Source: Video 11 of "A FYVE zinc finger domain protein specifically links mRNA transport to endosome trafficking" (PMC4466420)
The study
In hyphae of the corn smut fungus Ustilago maydis, endosomes move along microtubules and can carry mRNAs. The authors study Upa1, a protein with PAM2 and ankyrin-repeat regions, a FYVE domain (a type of domain known to bind endosomal lipids) and a RING domain. They use deletions and mutations to test what Upa1 and its parts do.

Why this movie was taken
It is part of a series comparing Gfp-tagged Upa1 versions that lack different regions. This living hypha, strain AB33upa1ΔFR-Gfp, expresses Upa1 without its C-terminal part (amino acids 1048–1287, containing the FYVE and RING domains), fused to Gfp. Hyphal growth was induced by changing the nitrogen source. Single panel, one fluorescence channel, apparently shown inverted, so darker means more Gfp signal. 200 ms exposure, 150 frames, about 30 s; the printed clock is in seconds and runs from 00.000 to 29.800. Display rate 5 frames/s. Scale bar 10 µm.

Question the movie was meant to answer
Where is Upa1-Gfp lacking the FYVE- and RING-containing region located in the hypha, and does its signal move, and if so how?

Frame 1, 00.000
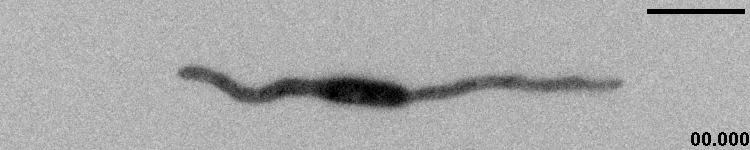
Upa1 normally rides on early endosomes that kinesin-3 and dynein shuttle along microtubules in *U. maydis* hyphae. Other work shows that these endosomes also carry mRNAs bound by Rrm4, and that Upa1 helps link this cargo to the membrane. FYVE domains generally bind PI3P, a lipid of early endosomes, so the C-terminal region is the likely membrane anchor. This strain lacks that region, along with RING, but keeps the PAM2 and ankyrin parts. The experiment asks whether these are enough to hold Upa1-Gfp on moving endosomes.

At the start, truncated Upa1-Gfp fills the cell as a diffuse cytoplasmic pool, reaching both ends without distinct endosome-like puncta. Its signal is strongest in the swollen middle, probably because thicker cytoplasm adds more fluorescence there; the slight mottling and a vaguely paler patch could be organelles or noise. A strong soluble pool could also hide faint endosomes, and motility cannot be judged from one frame.

The cell, about 45 µm long, has sent thin extensions from both ends of what is probably the original cell body. This bipolar form is typical when endosomal mRNA transport fails, so it fits impaired Upa1 function, though one hypha cannot establish that.

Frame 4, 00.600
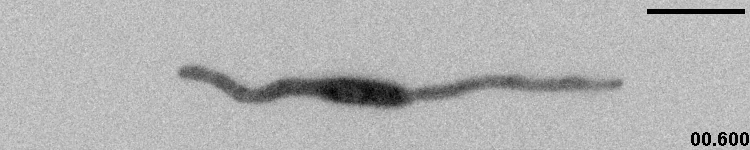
Truncated Upa1-Gfp stays a diffuse pool over these 0.6 s, with no spot that can be followed along either extension. In other *U. maydis* hyphae, early endosomes travel at roughly 2 µm/s, so a labelled one could have covered about 1 µm here, enough to notice. Its absence fits a protein that has largely lost its membrane anchor and diffuses in the cytosol. Individual molecules are probably moving all the time, but in an evenly mixed pool that motion leaves no visible trace. The interval is still too short to exclude rare runs, or endosomes too faint to stand out from the pool.

The paler patch in the swollen middle keeps its place from frame to frame while the fine mottling around it changes. This favours an organelle that partly excludes the protein, perhaps a vacuole or the nucleus, over noise, and makes most of the mottling look like noise. The cell shows no measurable growth, as expected on this timescale.

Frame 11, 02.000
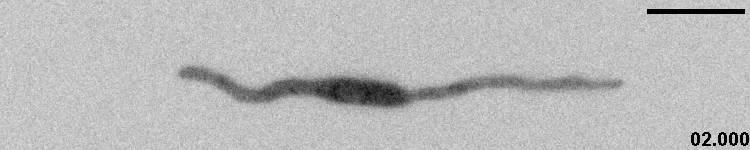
Truncated Upa1-Gfp is still spread through the cytoplasm, and no spot travels along either extension. This 1.4 s is a stronger test than before: an endosome running at about 2 µm/s would have covered nearly 3 µm, yet neither extension shows a displaced punctum. PAM2 and the ankyrin repeats therefore seem insufficient to keep most of the protein on moving endosomes, although a faint bound fraction could still be hidden.

The pool is not perfectly even. The pale patch, roughly 2–3 µm across, stays put, with denser signal on either side, including a small dense area at one edge that also holds its position. That area is probably cytoplasm packed beside the organelle, though a stationary cluster of protein is possible. The patch's size suits a nucleus, which a fusion of roughly 140 kDa should not enter passively, but a vacuole remains possible.

The slight dimming along the whole cell is more likely Gfp bleaching than protein loss.

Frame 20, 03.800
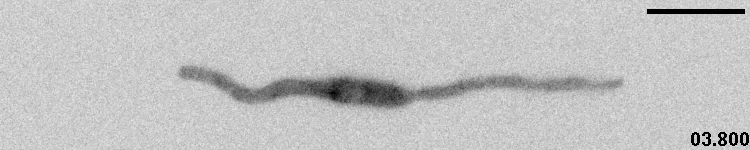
Truncated Upa1-Gfp remains a cytoplasmic pool with no visible directed transport along the extensions. Over these 1.8 s, an endosome running at about 2 µm/s would have covered some 3.6 µm, yet neither extension shows a punctum changing position. This adds to the case that most of the protein is off moving endosomes, though weakly labelled ones could still be lost in the pool.

The change is in the swollen middle, where the pale patch gains contrast over a second or so and the small dense area at its edge, on the side toward the shorter extension, stands out more sharply. The excluding organelle may have shifted slightly in depth, leaving less labelled cytoplasm above and below it. Denser material that lay across the patch may instead have slid off it and joined the dense area, which would explain both changes at once. Even bleaching would not by itself raise relative contrast, although display scaling could. The dense area's persistence as the rest dims makes a cluster of protein, or a less bleachable autofluorescent body, somewhat more plausible than before, but packed cytoplasm is not excluded.

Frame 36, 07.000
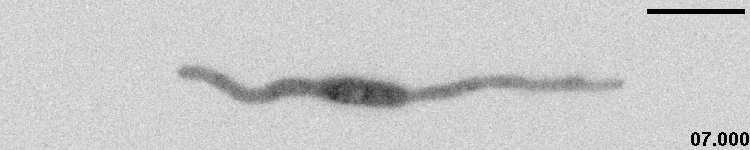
Truncated Upa1-Gfp still behaves mainly as a soluble cytoplasmic protein, but some denser material in the swollen middle now moves. The dense area beside the pale patch appears as a compact spot displaced by somewhat under 1 µm toward the shorter extension at 4.4 s, then lies back near its earlier place and blends into the surrounding cytoplasm by 6.4-7.0 s. That weakens my earlier suggestion of a stationary cluster.

Between about 5.4 and 7.0 s a faint, diffuse band of denser signal also crosses the pale patch, travelling some 3 µm from the far side toward the dense area. The patch loses about half its contrast as the band passes, so labelled material moving over or under the organelle explains the fading at least as well as the organelle shifting in depth. The band's pace, roughly 2 µm/s, is that of an endosome, so out-of-focus endosomes with a little residual label could form it; flowing cytoplasm could too.

A denser point appears in the longer extension about 4 µm beyond the swollen middle at 5.8 s and a similar one lies within half a micron of it afterwards, without a run. The whole cell keeps dimming, consistent with bleaching.

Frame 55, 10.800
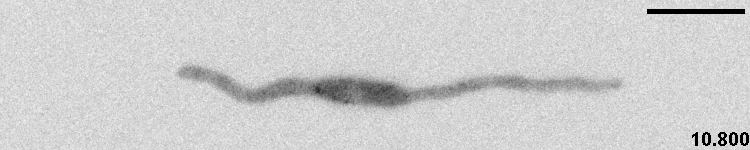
Most truncated Upa1-Gfp stays soluble, but a small fraction now rides on bodies that clearly move. The dense area beside the pale patch condenses into a compact spot by 8.2 s, then travels about 2 µm in 1.8 s to where the body narrows into the shorter extension, and stops there. Fainter dense material stays behind, so the body may have split from, or slid past, packed cytoplasm.

A second, fainter point runs in the longer extension. From 9.0 to 10.6 s it moves about 2 µm away from the swollen middle, at some 1.3 µm/s, and then becomes hard to follow. Steady one-way steps of this length in under 2 s are more than passive jostling would readily give, so motor-driven endosomes with weak residual labelling are the likeliest explanation; another organelle, an aggregate or an autofluorescent granule could also be carried.

Both movements are slower and shorter than the roughly 2 µm/s runs usual for early endosomes, and each spot is only about 1.4-1.6 times as strong as the cytoplasm beside it. Residual binding therefore involves little of the protein. The pale patch regains its contrast by the end, as expected once dense material has moved off it.

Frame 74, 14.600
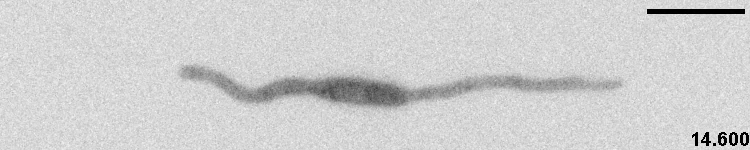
Truncated Upa1-Gfp remains mostly soluble, while the body that reached the neck of the shorter extension pauses there and then leaves. It fluctuates in strength but keeps its place within about half a micron until 13.2 s, so for over 2 s it is a persistent body rather than a passing density. From 13.4 s it weakens and stretches toward the shorter extension, and by 14.6 s a faint point lies about 1 µm farther out. A still fainter point may have run ahead of it, close to the limit of detection.

A run, a stop and a new start are typical of organelles handled by motors, and early endosomes in this fungus are moved by both kinesin-3 and dynein. That fits a weakly labelled endosome, though an aggregate or autofluorescent granule caught up in the same traffic would look alike.

The broader dense area beside the pale patch remains about 1.5 µm away throughout, so it is separate from the neck body and is probably packed cytoplasm. The pale patch persists, slightly weaker toward 14.6 s. The longer extension shows no new followable run, although an endosome at 2 µm/s could have covered over 7 µm.

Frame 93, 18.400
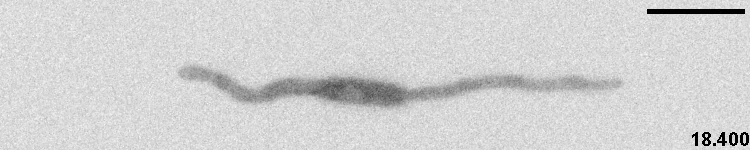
Truncated Upa1-Gfp stays mostly soluble, but another dense body moves past the excluding organelle toward the shorter extension. It is first recognisable at about 15.2-15.6 s on the organelle's far shoulder, follows its long margin, pauses as a compact spot about half a micron across at 16.6-17.4 s, and reaches the near shoulder by 18.0 s, some 3 µm in under 3 s. It then blurs into dense cytoplasm. The course along the margin suggests that the body, perhaps a weakly labelled endosome, is guided around the organelle by microtubules beside it; cytoplasm pushed round it is less likely to keep so compact a form.

A separate point sits at the neck, clear at 17.4 s while the first body is still beside the organelle. At least two particles therefore carry label at once. The faint point that left the neck earlier stays about 1-1.5 µm into the shorter extension until 16 s.

The pale patch is about 2.5-3 µm across, rounded, and holds its place, with a smaller and still paler area inside it near the far edge. That favours a nucleus with a nucleolus, though a vacuole remains possible. The longer extension gives no followable run in these 3.8 s.

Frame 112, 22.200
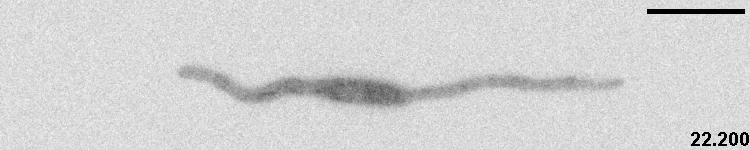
Most truncated Upa1-Gfp is still soluble, but several faint particles now populate the shorter extension. At 19.0 s one point is sharp at the neck and a second lies about 1.5 µm farther out. By 21.0 s one point remains about 1 µm beyond the neck, and two new ones have appeared 4.5 and 5.5 µm beyond it, where the extension bends. The outermost of these drifts inward by roughly half a micron up to 22 s; its neighbour hardly moves. The gaps prevent joining the neck points with those at the bend, so they may have run there, or come into focus.

The particles coexist and last for more than a second each, which makes noise or packed cytoplasm an unlikely cause for all of them. Their slow, confined behaviour contrasts with the long runs usual for endosomes carrying intact Upa1. Weakly labelled endosomes that are pausing would fit, as would aggregates or autofluorescent granules.

The pale patch keeps its contrast and place through 22.2 s. The longer extension shows no sustained run, apart from a small, fairly steady dense point where it leaves the swollen middle.

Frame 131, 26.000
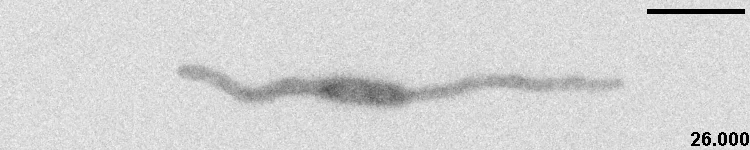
Truncated Upa1-Gfp remains mainly soluble, while faint particles now move inward along both extensions. In the longer extension a point appears about 4 µm from the swollen middle at 25.0 s and travels about 1 µm toward it by 26.0 s. In the shorter extension the two points at the bend persist to about 23 s, and from 24.0 to 26.0 s a faint particle can be followed inward over almost 3 µm, at about 1.3 µm/s. Movement along the cell axis on both sides fits microtubule-based transport of a little residual label better than random jostling, although it is still slower than the usual 2 µm/s of early endosomes.

Dense material at the neck is near its outer position at 24.0 s, then lies progressively nearer the cell middle, ending about 1 µm inward as a broader, stronger patch at 26.0 s. That drift, about 0.5 µm/s, could be a body moving or cytoplasm packing beside the organelle.

The pale patch loses a good part of its contrast around 24 s and then starts to recover. A diffuse dense band crosses it toward the shorter extension at 22-25 s, as happened around 6 s, so passing material again explains the fading without the organelle changing depth.

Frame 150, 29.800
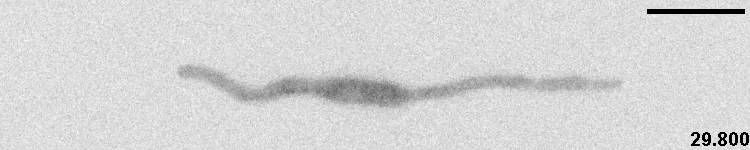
Truncated Upa1-Gfp ends the recording mostly as a soluble pool, with a few faint particles still moving. In the longer extension the point sharpens at 26.2 s, slows almost to a halt near 27-28 s, and edges inward again, about 1 µm over the interval. In the shorter extension another particle moves steadily inward by nearly 2 µm from 27.2 to 29.8 s, at about 0.7 µm/s, with a second just ahead of it at the end. The dense material beside the excluding organelle peaks near 27 s and then blends into the cytoplasm.

These particles look like endosomes keeping a trace of label, but no marker shows that. A companion recording of full-length Upa1-Gfp has spots several times stronger than the pool, running at about 2 µm/s for many microns. Here the spots exceed the pool by half at most and move in short, slow steps. The kept regions therefore seem insufficient to hold most Upa1 on moving endosomes, fitting a membrane-anchoring role for the missing one. Another companion strain lacking only the RING part still shuttles, which points to the FYVE-containing stretch. Rrm4 keeps some motility even without Upa1 (PMC9249222), so truncated Upa1 bound to Rrm4 or another partner could be carried weakly.

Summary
Upa1 normally rides on early endosomes that motors shuttle along microtubules, and other work shows that these endosomes carry Rrm4-bound mRNAs. Without its FYVE- and RING-containing end, Upa1-Gfp fills this hypha as a mainly soluble pool from 0 to 29.8 s. The pool looks strongest in the swollen middle, probably because the cytoplasm is thicker there.

A few faint particles stand out from the pool by about half at most, and some move. One leaves the swollen middle and travels 2 µm to the neck of the shorter extension (8.2-10.0 s), pauses for about 3 s and leaves. Another slides some 3 µm past the excluding organelle (15.2-18.0 s). In the longer extension one runs 2 µm outward (9.0-10.6 s) and one about 2 µm inward (25.0-29.8 s). In the shorter extension particles move 2-3 µm inward (24-26 and 27.2-29.8 s). Most go at about 0.5-1.3 µm/s, slower than the usual 2 µm/s.

A rounded pale patch stays in the middle throughout, probably a nucleus that excludes the protein. It fades for a second or two around 6 and 24 s, as denser material crosses it. The cell loses about 45% of its signal, fastest in the first 3 s and most likely through Gfp bleaching, and shows no measurable growth.

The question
Truncated Upa1-Gfp is located mainly in the cytosol and most of its signal shows no directed transport. The movie answers this clearly: the diffuse pool is plain at 0, 3.8, 22.2 and 29.8 s, and the strong, fast, long runs seen in a companion recording of full-length Upa1-Gfp are absent. A small fraction sits on faint particles that take short, mostly slow steps in both extensions and through the middle (8.2-10.6, 15.2-18.0, 24-29.8 s). Residual transport is thus weak rather than nil, but whether these particles are endosomes is not shown. The kept PAM2 and ankyrin regions seem insufficient to keep most Upa1 on moving endosomes. This movie cannot separate FYVE from RING; a companion strain lacking only the RING part still shuttles, which points to the FYVE-containing stretch. In another companion recording, Rab5a-marked endosomes still shuttle in a bipolar cell lacking Upa1, so stopped endosomes are an unlikely explanation here.

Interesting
1. The moving particles imply that some truncated Upa1 may still be carried. Confidence that they are real moving bodies is high for the clearest (9.0-10.6, 25-29.8 s), but their identity is open: endosomes labelled through a partner such as Rrm4, aggregates, or autofluorescent granules. Two-colour imaging with Rab5a, an untagged strain, deletion of *rrm4* in this background, and microtubule depolymerisation would separate these.

2. The cell carries extensions of unequal length at both ends. Bipolar growth is typical when endosomal mRNA transport fails (PMC9249222), so the truncation probably impairs Upa1 function. The shape is certain, but the cause is only suggestive from one cell. Counting bipolar hyphae in this strain, wild type and a *upa1* deletion would test it.

3. The pale patch is 2.5-3 µm across, with a smaller, still paler area inside, as expected of a nucleus with a nucleolus. Confidence is moderate, since a vacuole could look similar. A nuclear marker, a vacuole dye and fast z-stacks would identify it, and show whether dense material passing over it causes its fading.

